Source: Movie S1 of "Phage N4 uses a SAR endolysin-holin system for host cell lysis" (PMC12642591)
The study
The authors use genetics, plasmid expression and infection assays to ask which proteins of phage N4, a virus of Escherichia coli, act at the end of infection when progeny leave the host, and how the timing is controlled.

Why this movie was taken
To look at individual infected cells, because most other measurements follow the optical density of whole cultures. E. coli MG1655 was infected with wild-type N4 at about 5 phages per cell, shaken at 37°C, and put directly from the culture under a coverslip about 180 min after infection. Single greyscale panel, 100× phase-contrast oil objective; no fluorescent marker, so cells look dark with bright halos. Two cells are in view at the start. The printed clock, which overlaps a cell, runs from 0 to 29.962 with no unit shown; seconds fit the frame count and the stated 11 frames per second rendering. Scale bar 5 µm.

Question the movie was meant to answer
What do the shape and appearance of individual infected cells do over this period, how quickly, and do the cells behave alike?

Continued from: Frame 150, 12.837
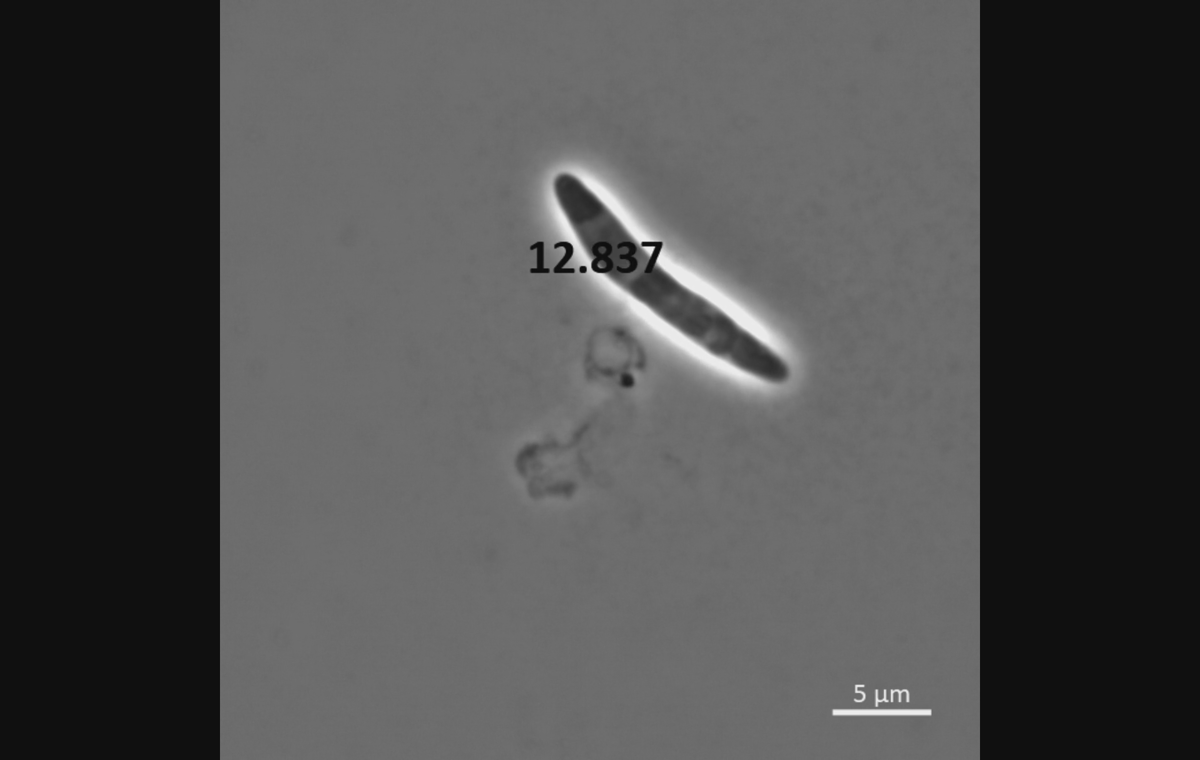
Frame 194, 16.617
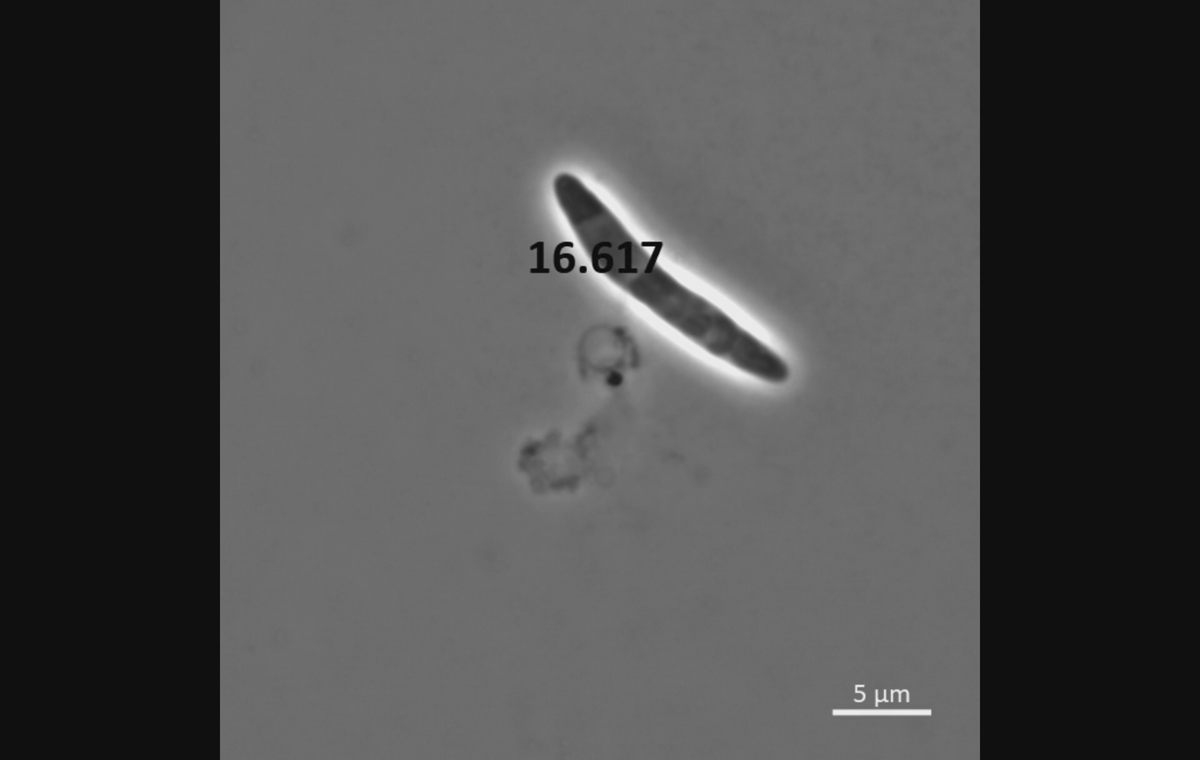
The burst cell's envelope is now slowly remodelling without turgor. Over 3.8 s, the far ghost changes from an angular fragment with fairly straight edges to a slightly more compact, scalloped outline. The remaining strand turns beaded and begins to curl round, and a faint round body just under 1 µm across sharpens beside the ghost. Membrane without peptidoglycan support tends to fold and pinch into vesicles, and phage-lysed E. coli are known to shed vesicles this way (PMC8289217). Residual wall is probably being lost here, although passive crumpling of the fragment would look similar.

Beside the neighbour, the circle becomes smoother and widens slightly, from about 2.2 to 2.3 µm, between its short, separate wall pieces. That fits a resealed vesicle, perhaps inner membrane, sitting in an open cup of outer envelope, although a leaky round shell could look alike. The attached knot becomes rounder and larger, as compacting membrane or trapped contents would, though a focus shift could contribute.

The neighbour remains dense and rod-shaped about 8 s after the burst, so a lysing cell alongside does not trigger prompt lysis.

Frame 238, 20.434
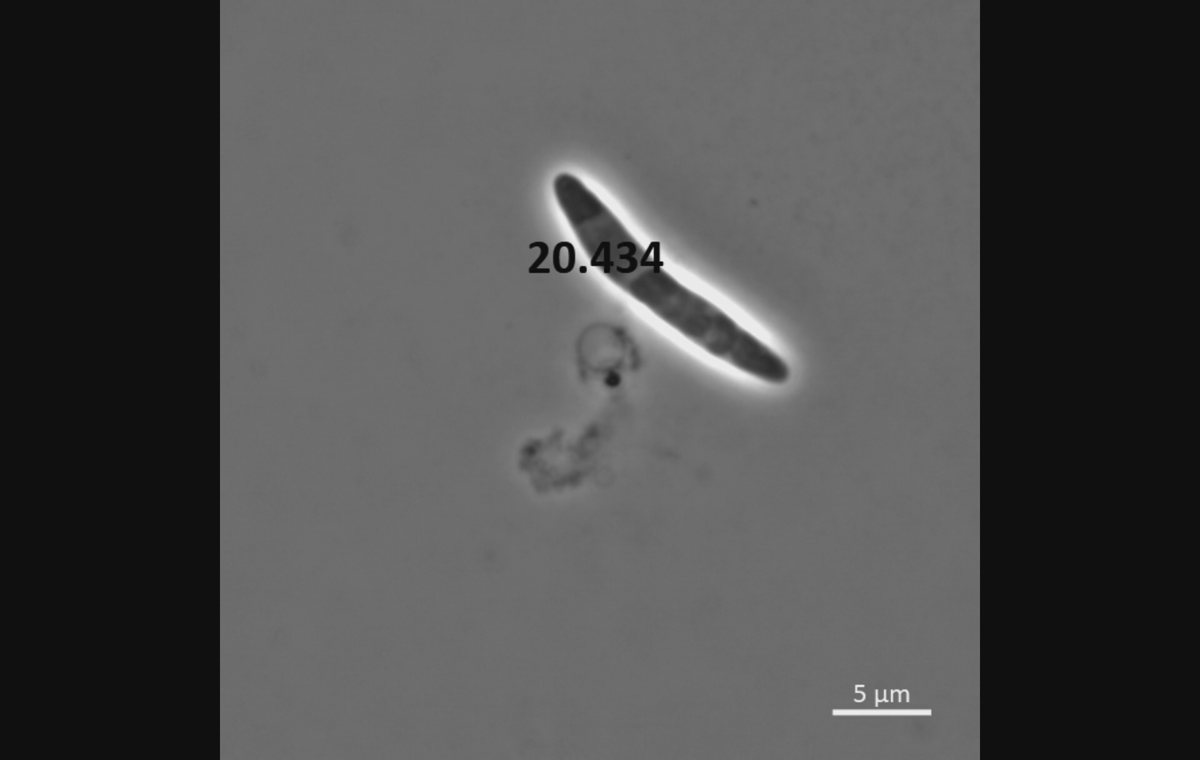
The burst cell's remains are changing far more slowly, but still in a consistent direction: the rupture took well under a second, whereas almost 4 s now brings only gradual remodelling. The circle beside the neighbour keeps enlarging, from about 2.3 to 2.4 µm, while the longer cell's width stays constant, so a focus change is unlikely. A fully leaky shell would not swell, so this is probably a sealed vesicle taking up water or drawing in membrane from the wall pieces beside it. It is pale, so it holds little dense cytoplasm.

The beaded strand closes into a rounded lobe about 1 µm across against the far ghost, whose outline becomes more broken into lobes. The ghost departs steadily further from its starting form, where thermal jiggling alone would fluctuate around it. This supports continuing membrane folding and vesiculation, though the images cannot show whether residual wall is still being lost.

The neighbour keeps its rod shape, halo and sharply bounded polar zone about 12 s after the burst. The pale patches toward its other pole shift subtly, too little to call the start of lysis. The two cells have therefore not lysed together on a scale of seconds.

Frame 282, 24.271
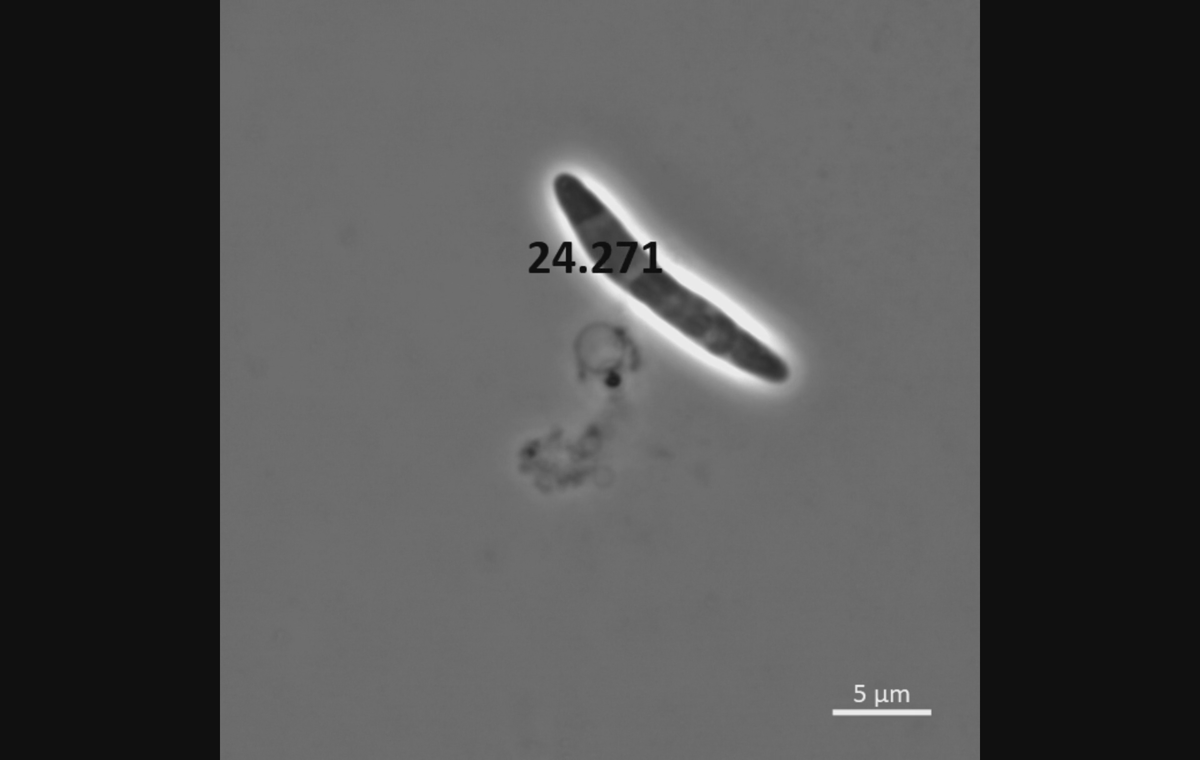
The longer cell is still intact about 16 s after its neighbour burst. It keeps its rod shape, bright halo and sharply bounded polar zone, its width is constant to within a few hundredths of a micrometre, and the pale patches toward its other pole fluctuate without enlarging or merging as the curved cell's did before rupture. Its envelope may already be weakened, but no visible lysis has begun.

A 16 s gap after about 180 min of infection says little about how synchronous N4 lysis is: single phage lambda lysogens lysed anywhere from 45 to 75 min after induction (PMC3166277). Released phage could also adsorb to this cell. In T4, such superinfection delays lysis (PMC11413866), and N4 too is known for lysis inhibition (PMC7650795), but this movie cannot test that.

The burst cell's remains go on remodelling slowly. The circle reaches about 2.4 µm, the far ghost's lower edge breaks further into small lobes, and loose fragments drift nearby, as expected for membrane relaxing without a wall.

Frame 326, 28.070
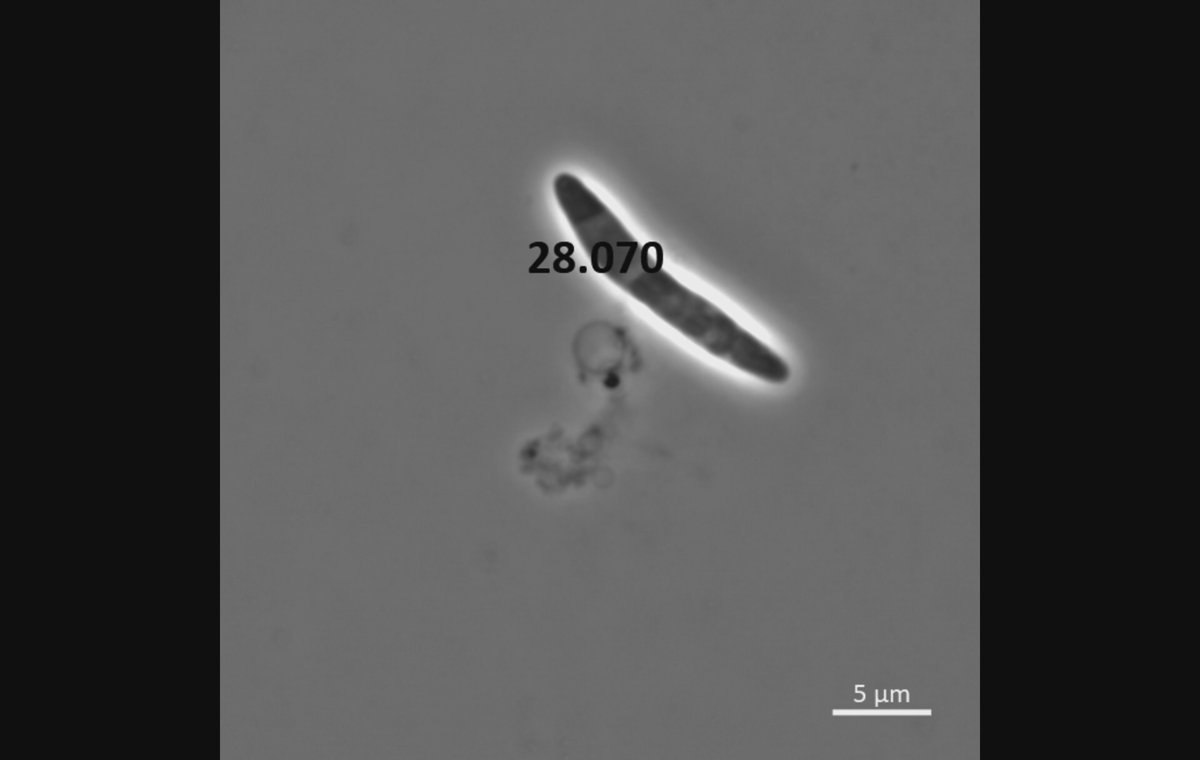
The longer cell remains intact about 20 s after its neighbour burst, with no visible step toward lysis: its outline, halo and sharply bounded polar zone persist, and its pale patches show no progressive widening. The curved cell deformed plainly for only about 4 s or less before it ruptured, so if this cell fails the same way, its stability means only that it has not entered that short final phase. Muramidase could already be cutting its wall unseen. Phase contrast shows only that it retains dense contents and shape; a sacculus can keep a rod shape with little turgor.

The burst cell's remains still change, ever more slowly. The circle widens from about 2.4 to 2.5 µm while the wall piece on its outer side shortens to a bead, so the vesicle may be taking up that membrane as well as water. The dark knot stays attached. The far ghost's small rounded lobes become more distinct, as slow vesiculation would produce, with no sign of further rapid breakdown.

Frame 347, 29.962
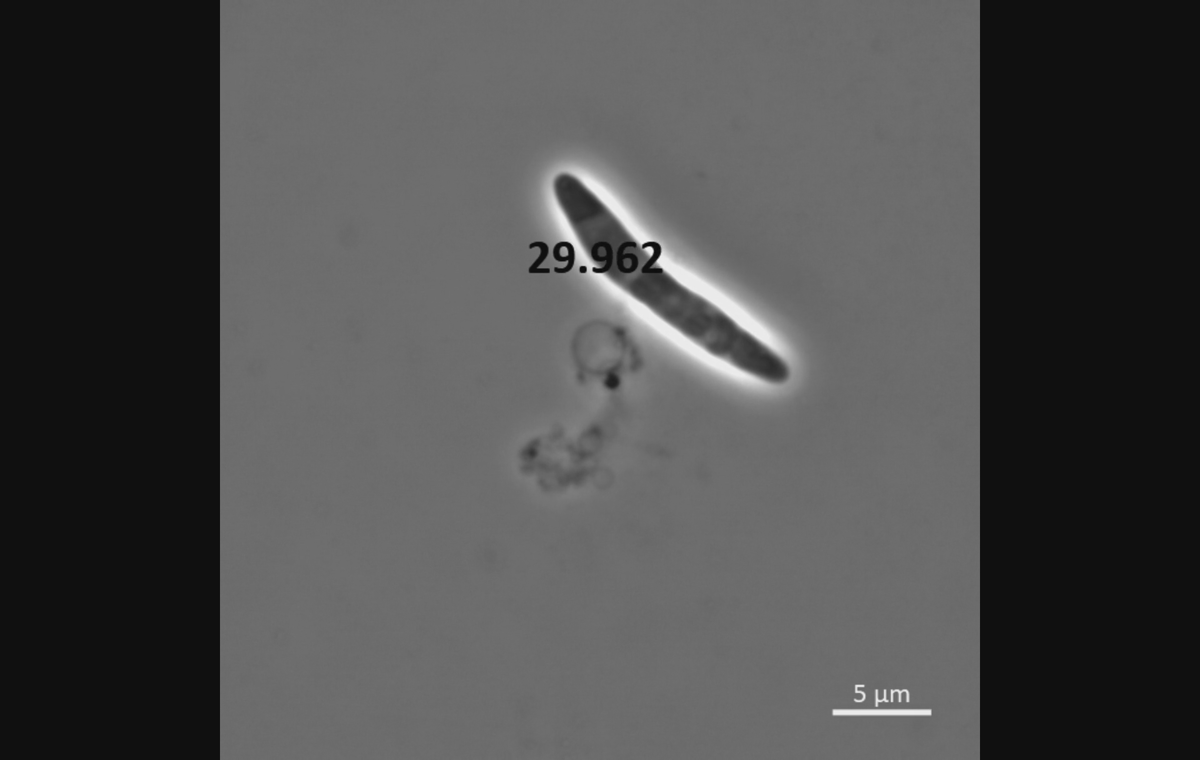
The system has nearly settled: over these last 1.9 s the surviving cell does not change, and the burst cell's remains change only slightly, with the circle edging up to almost 2.6 µm. The longer cell keeps its dense contents, rod outline, polar boundary and pale patches almost 22 s after its neighbour burst. Its internal patchiness alone therefore doesn't predict imminent lysis. The circle, dark knot and lobed ghost persist, so some envelope outlasts the release of contents.

The curved cell thus went from a dense rod to a torn one within about a second, after a few seconds in which its middle broadened and one pole emptied, and it never first became a sphere. In phage lambda, infected cells lacking spanins round up and can persist as spheres because the outer membrane holds (PMC10865782). The abrupt rupture here suggests that N4 also disables the outer membrane, but one burst identifies no protein. Nor can it show whether the longer cell would have lysed later.

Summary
Late in N4 infection, an E. coli cell releases progeny once its inner membrane, peptidoglycan and outer membrane all fail. N4's muramidase probably weakens the wall while the cell still looks like a dense rod.

Taking the clock as seconds, both cells looked almost stable until about 4, apart from a 2% broadening of the curved cell. Its middle then bulged from about 2.2 to 2.5 µm while its dense contents drew back about 0.9 µm from the pole beside its neighbour by 7.58, leaving a pale cap by 8.10. At 8.19 a dark bleb broke from its convex flank near mid-cell and by 8.28 contents were jetting out, probably driven by turgor. The breach became a long tear by 8.53, the halves separated over most of their width by 8.70, and the far half was emptying at 9.05. Most of the released cloud dispersed within about another 1.3 s, leaving pale ghosts.

These remnants remodelled slowly to the end. One half rounded into a circle that widened steadily from about 2.2 µm (12.84) to almost 2.6 µm (29.96), and the far ghost broke into small rounded lobes, so membrane resealing and vesiculation probably continued. The longer cell stayed dense and rod-shaped throughout, with constant width.

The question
The movie answers partly. One cell shows clearly that lysis can be abrupt and explosive: about 4 s of mid-body widening and polar withdrawal (about 4 to 8.10), a side-wall burst (8.19), and loss of rod form within about a second (by 9.05), without first becoming a sphere. The round ghost appears only afterwards (from about 11). The companion recording, Movie S2, shows a second cell doing much the same: its contents leave one pole over about 3 s, an empty cap stays outlined, the cell widens, its side bursts within one 0.19 s frame, and the cap becomes a ring.

The two cells here did not behave alike in this window, since the longer one remained intact to 29.96. That shows different timing on a scale of seconds, but cannot tell whether it would lyse later or the same way. With two recorded bursts, no uninfected or mutant comparison, and no clock unit, the movies establish neither how typical this is nor the proteins responsible.

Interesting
First, the curved cell's contents left one pole before the side wall visibly opened (7.58 to 8.10), and Movie S2 shows the same order. Contents may have been drawn into the yielding mid-cell, or the inner membrane may have retracted or leaked first. I am sure of the order in both cells, but not of the cause. Fast imaging with cytoplasmic and periplasmic fluorescent proteins plus a membrane-potential dye could test it.

Second, the longer cell kept a sharply bounded dense polar zone for 30 s. It could be packed phage, compacted DNA or a membrane-bounded compartment. The boundary is certain and its nature open. Tagged capsids, DNA stain and photobleaching across the boundary, or cryo-electron tomography, would separate these.

Third, one cell left two unlike remnants: a smooth, slowly growing circle flanked by wall-like pieces and a lobed ghost (29.96). The growth suggests a sealed vesicle that takes up water or membrane, and residual wall may differ between the halves. I am sure of the growth and moderately sure of the sealing. Separate labels for inner membrane, peptidoglycan and outer membrane would identify each layer.

